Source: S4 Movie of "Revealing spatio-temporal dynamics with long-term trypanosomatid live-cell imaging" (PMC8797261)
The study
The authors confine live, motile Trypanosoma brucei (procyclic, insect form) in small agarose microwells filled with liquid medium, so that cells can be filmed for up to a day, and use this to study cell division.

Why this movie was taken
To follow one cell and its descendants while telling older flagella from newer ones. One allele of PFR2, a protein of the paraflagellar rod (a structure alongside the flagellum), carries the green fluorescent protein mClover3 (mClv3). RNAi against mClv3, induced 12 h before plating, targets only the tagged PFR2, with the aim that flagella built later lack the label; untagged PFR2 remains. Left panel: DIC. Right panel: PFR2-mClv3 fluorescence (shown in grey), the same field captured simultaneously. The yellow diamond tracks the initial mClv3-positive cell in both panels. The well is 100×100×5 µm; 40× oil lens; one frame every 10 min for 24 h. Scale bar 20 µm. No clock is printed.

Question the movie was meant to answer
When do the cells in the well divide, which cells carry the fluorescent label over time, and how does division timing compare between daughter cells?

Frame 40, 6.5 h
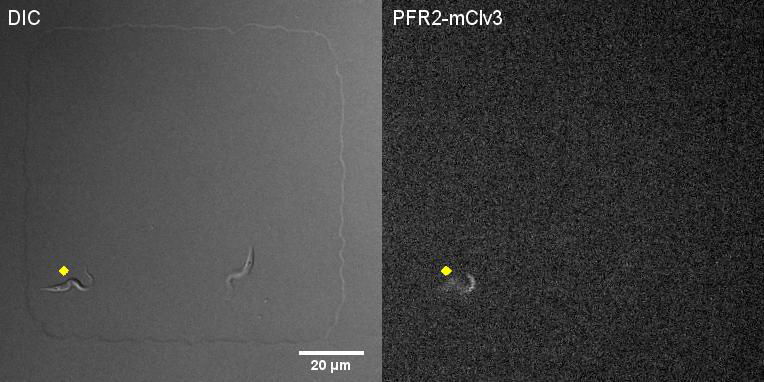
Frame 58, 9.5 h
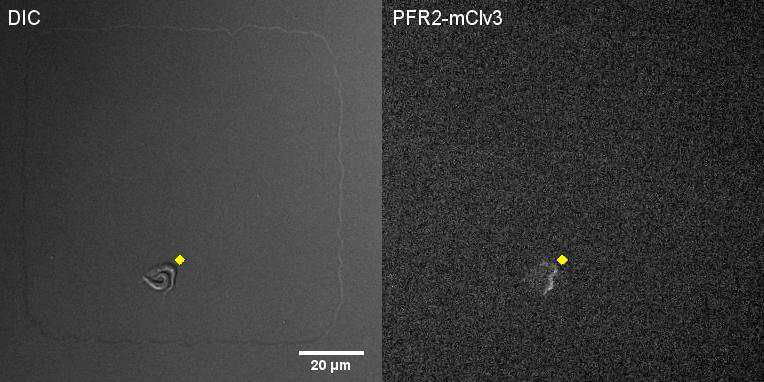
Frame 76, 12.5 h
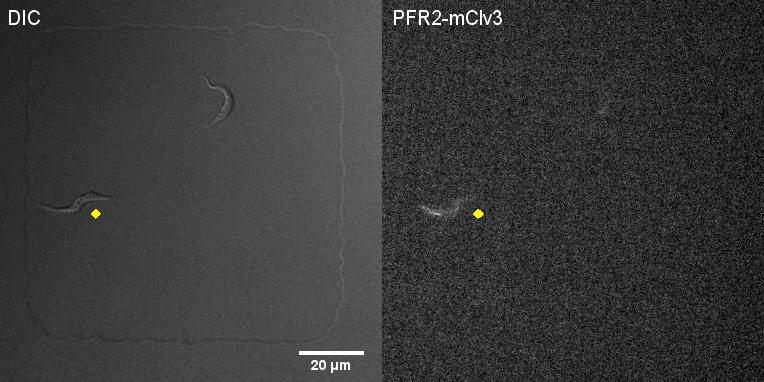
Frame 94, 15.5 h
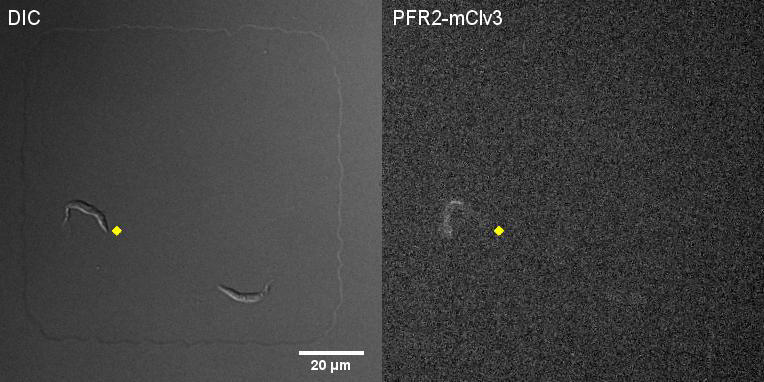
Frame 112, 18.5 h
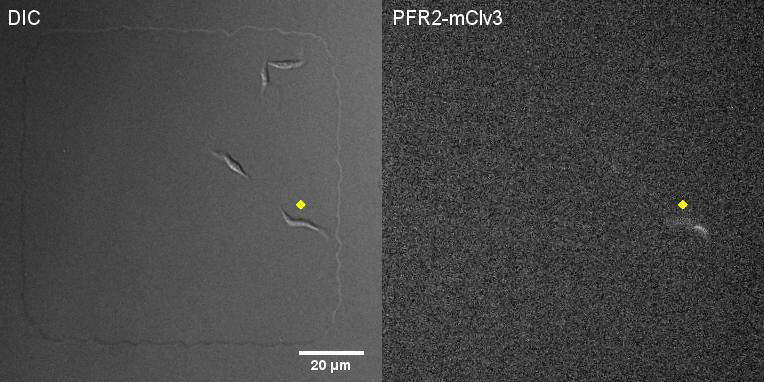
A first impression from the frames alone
Separated sisters repeatedly join tail to tail, then release within minutes. Seen: the sisters meet posterior to posterior with anterior ends pointing apart at 10.0, 10.7, 11.0, 11.3, 12.2, 13.0 and 13.5 h, and are clearly apart in between (11.2, 11.5, 12.5, 13.2, 13.7 h). Known: procyclic cells awaiting abscission have been described joined by the old-flagellum daughter's posterior to the side of her sister, which is a different geometry. Inference: the repeated use of the same end after full separation suggests a weakly sticky posterior (surface coat or secreted material) or a mechanical trap between oppositely pulling swimmers. Random collision in a 5 µm deep well could also produce some of these poses.

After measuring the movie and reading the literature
Separated trypanosome sisters repeatedly meet tail to tail
Two sister trypanosomes that had already swum fully apart were caught touching by the tips of their rear ends in 10 of 42 later frames, far more often than chance meetings would give, but whether the tips actually stick was not tested.

Untested first: no film here is fast enough to show two tips holding while both flagella pull, and no well pairs cells known to be unrelated. So stickiness, and any link to being sisters, is inference.

Trypanosomes swim flagellum first, so cells touching by their rear tips should part at once. The founder divides at about 2 h. From 9.8 to 16 h its labelled old-flagellum daughter and dark sister are joined at their rear tips in 10 of 42 frames (60, 61, 65, 67, 69, 74, 75, 79, 82, 97), with full separation between. Flagella point away from the junction each time. All seven frames of the first reader hold.

Is it chance? Re-pairing the two cells' outlines from different frames gives rear-tip contact in 0.2-0.3% of pairings against 24% of frames. Contacts were called by eye, so I ran a second, automatic test: frames in which the cells form one long end-to-end chain. It gives 9 of 42 against 1.4% expected; seven of the nine are tail to tail, two are not. It confirms the excess but cannot tell the ends.

Does it repeat? In S1, parental cells without RNAi, 8 of 76 two-cell frames are tail to tail, with 10 of 66 automatic chains after two errors are removed, against 1.7%. S5 shows two cases. S3 speaks against a general rule: no clear case, 2 of 47 chains, as chance predicts. The first 7.5 h of S4 have about two in 44. Contacts by other parts are also somewhat commoner than chance. The effect is therefore real in two pairs, variable, and not universal.

What is it? A weakly sticky rear end fits best. An unbroken elastic tether from division is a rival: bridges before abscission are known, but no thread is visible, contacts are rarer soon after division, and three cells later share one junction (127-128). Longer cells or a thinner fluid layer may raise contact generally. At 10 min per frame, 'release within minutes' is only an upper bound.

The source paper does not mention it; Fig 3B skips the window, and Figs 1, 2 and S2 Fig show nothing of it. The nearest paper opened reports T. carassii anchoring by its posterior end to host cells and glass. What is left as new is reversible tail-to-tail contact between separated procyclic T. brucei. Fast imaging with marked unrelated cells would decide.

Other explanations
1. Independent chance encounters (about 3%): 0.2-0.3% PP per frame expected, 24% seen in frames 58-99. S3 alone is consistent with it.
2. Residual elastic tether or incomplete abscission (about 15%): would explain same-end rejoining; bridges before abscission are known. Against: no thread in contrast-stretched separated frames (no positive control), separation across most of the well, fewer contacts in the first 7.5 h, later three-cell junction. A thread too thin for DIC is not excluded.
3. Mechanical, hydrodynamic or well-depth effect (about 20%): longer cells (single median length 17.4 then 21.3 µm) or a thinner fluid layer could raise all contacts, and non-PP contacts are raised too. Mid-well cases (79, 82) show walls are not needed. Does not obviously select rear tips.
4. Debris carried on one posterior (about 5%): no particle seen, not excluded.
5. Misread single dividing cell (about 2%): both cells are seen fully apart between contacts and one keeps the label.

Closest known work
Nearest, opened: PMC6759355, Trypanosoma carassii anchors by its posterior end to red cells, leukocytes, vessel wall and glass, flagellum free. Same: posterior end as attachment site. Differs: species, and partner is host cell or surface. Left as new: reversible posterior-to-posterior contact between separated procyclic T. brucei.
PMC4159584, opened: before abscission, procyclic daughters joined posterior to side, bloodstream daughters posterior to posterior. Differs: before, not hours after, separation.
PMC6771564, opened: daughters differ in posterior shape; no rejoining in passages read.
PMC4870996, PMC11796343 (abstract openings only): procyclic flagellar membrane fusion. Differs: flagella, not posterior ends.
PMC10745224 (abstract opening only): T. brucei in microfluidic traps.
From memory, a lead only: agglutinated trypanosomes forming rosettes with posterior ends inward; two searches did not find it.

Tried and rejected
Independent chance as a sufficient cause: rejected in S4 and S1, not in S3. RNAi or label as the cause: rejected by S1, and S2 Fig shows normal growth. Wall trapping: rejected as necessary by mid-well cases. Visible thread: none seen, weak evidence. Automatic chain test: supports excess contact but does not identify the ends, missed three PP frames and made two errors in S1. Some automatic tip labels were swapped or on the wall; contact frames and listed bad frames were excluded from null 1. Sister-specificity, load-bearing attachment and dwell time: not testable here.

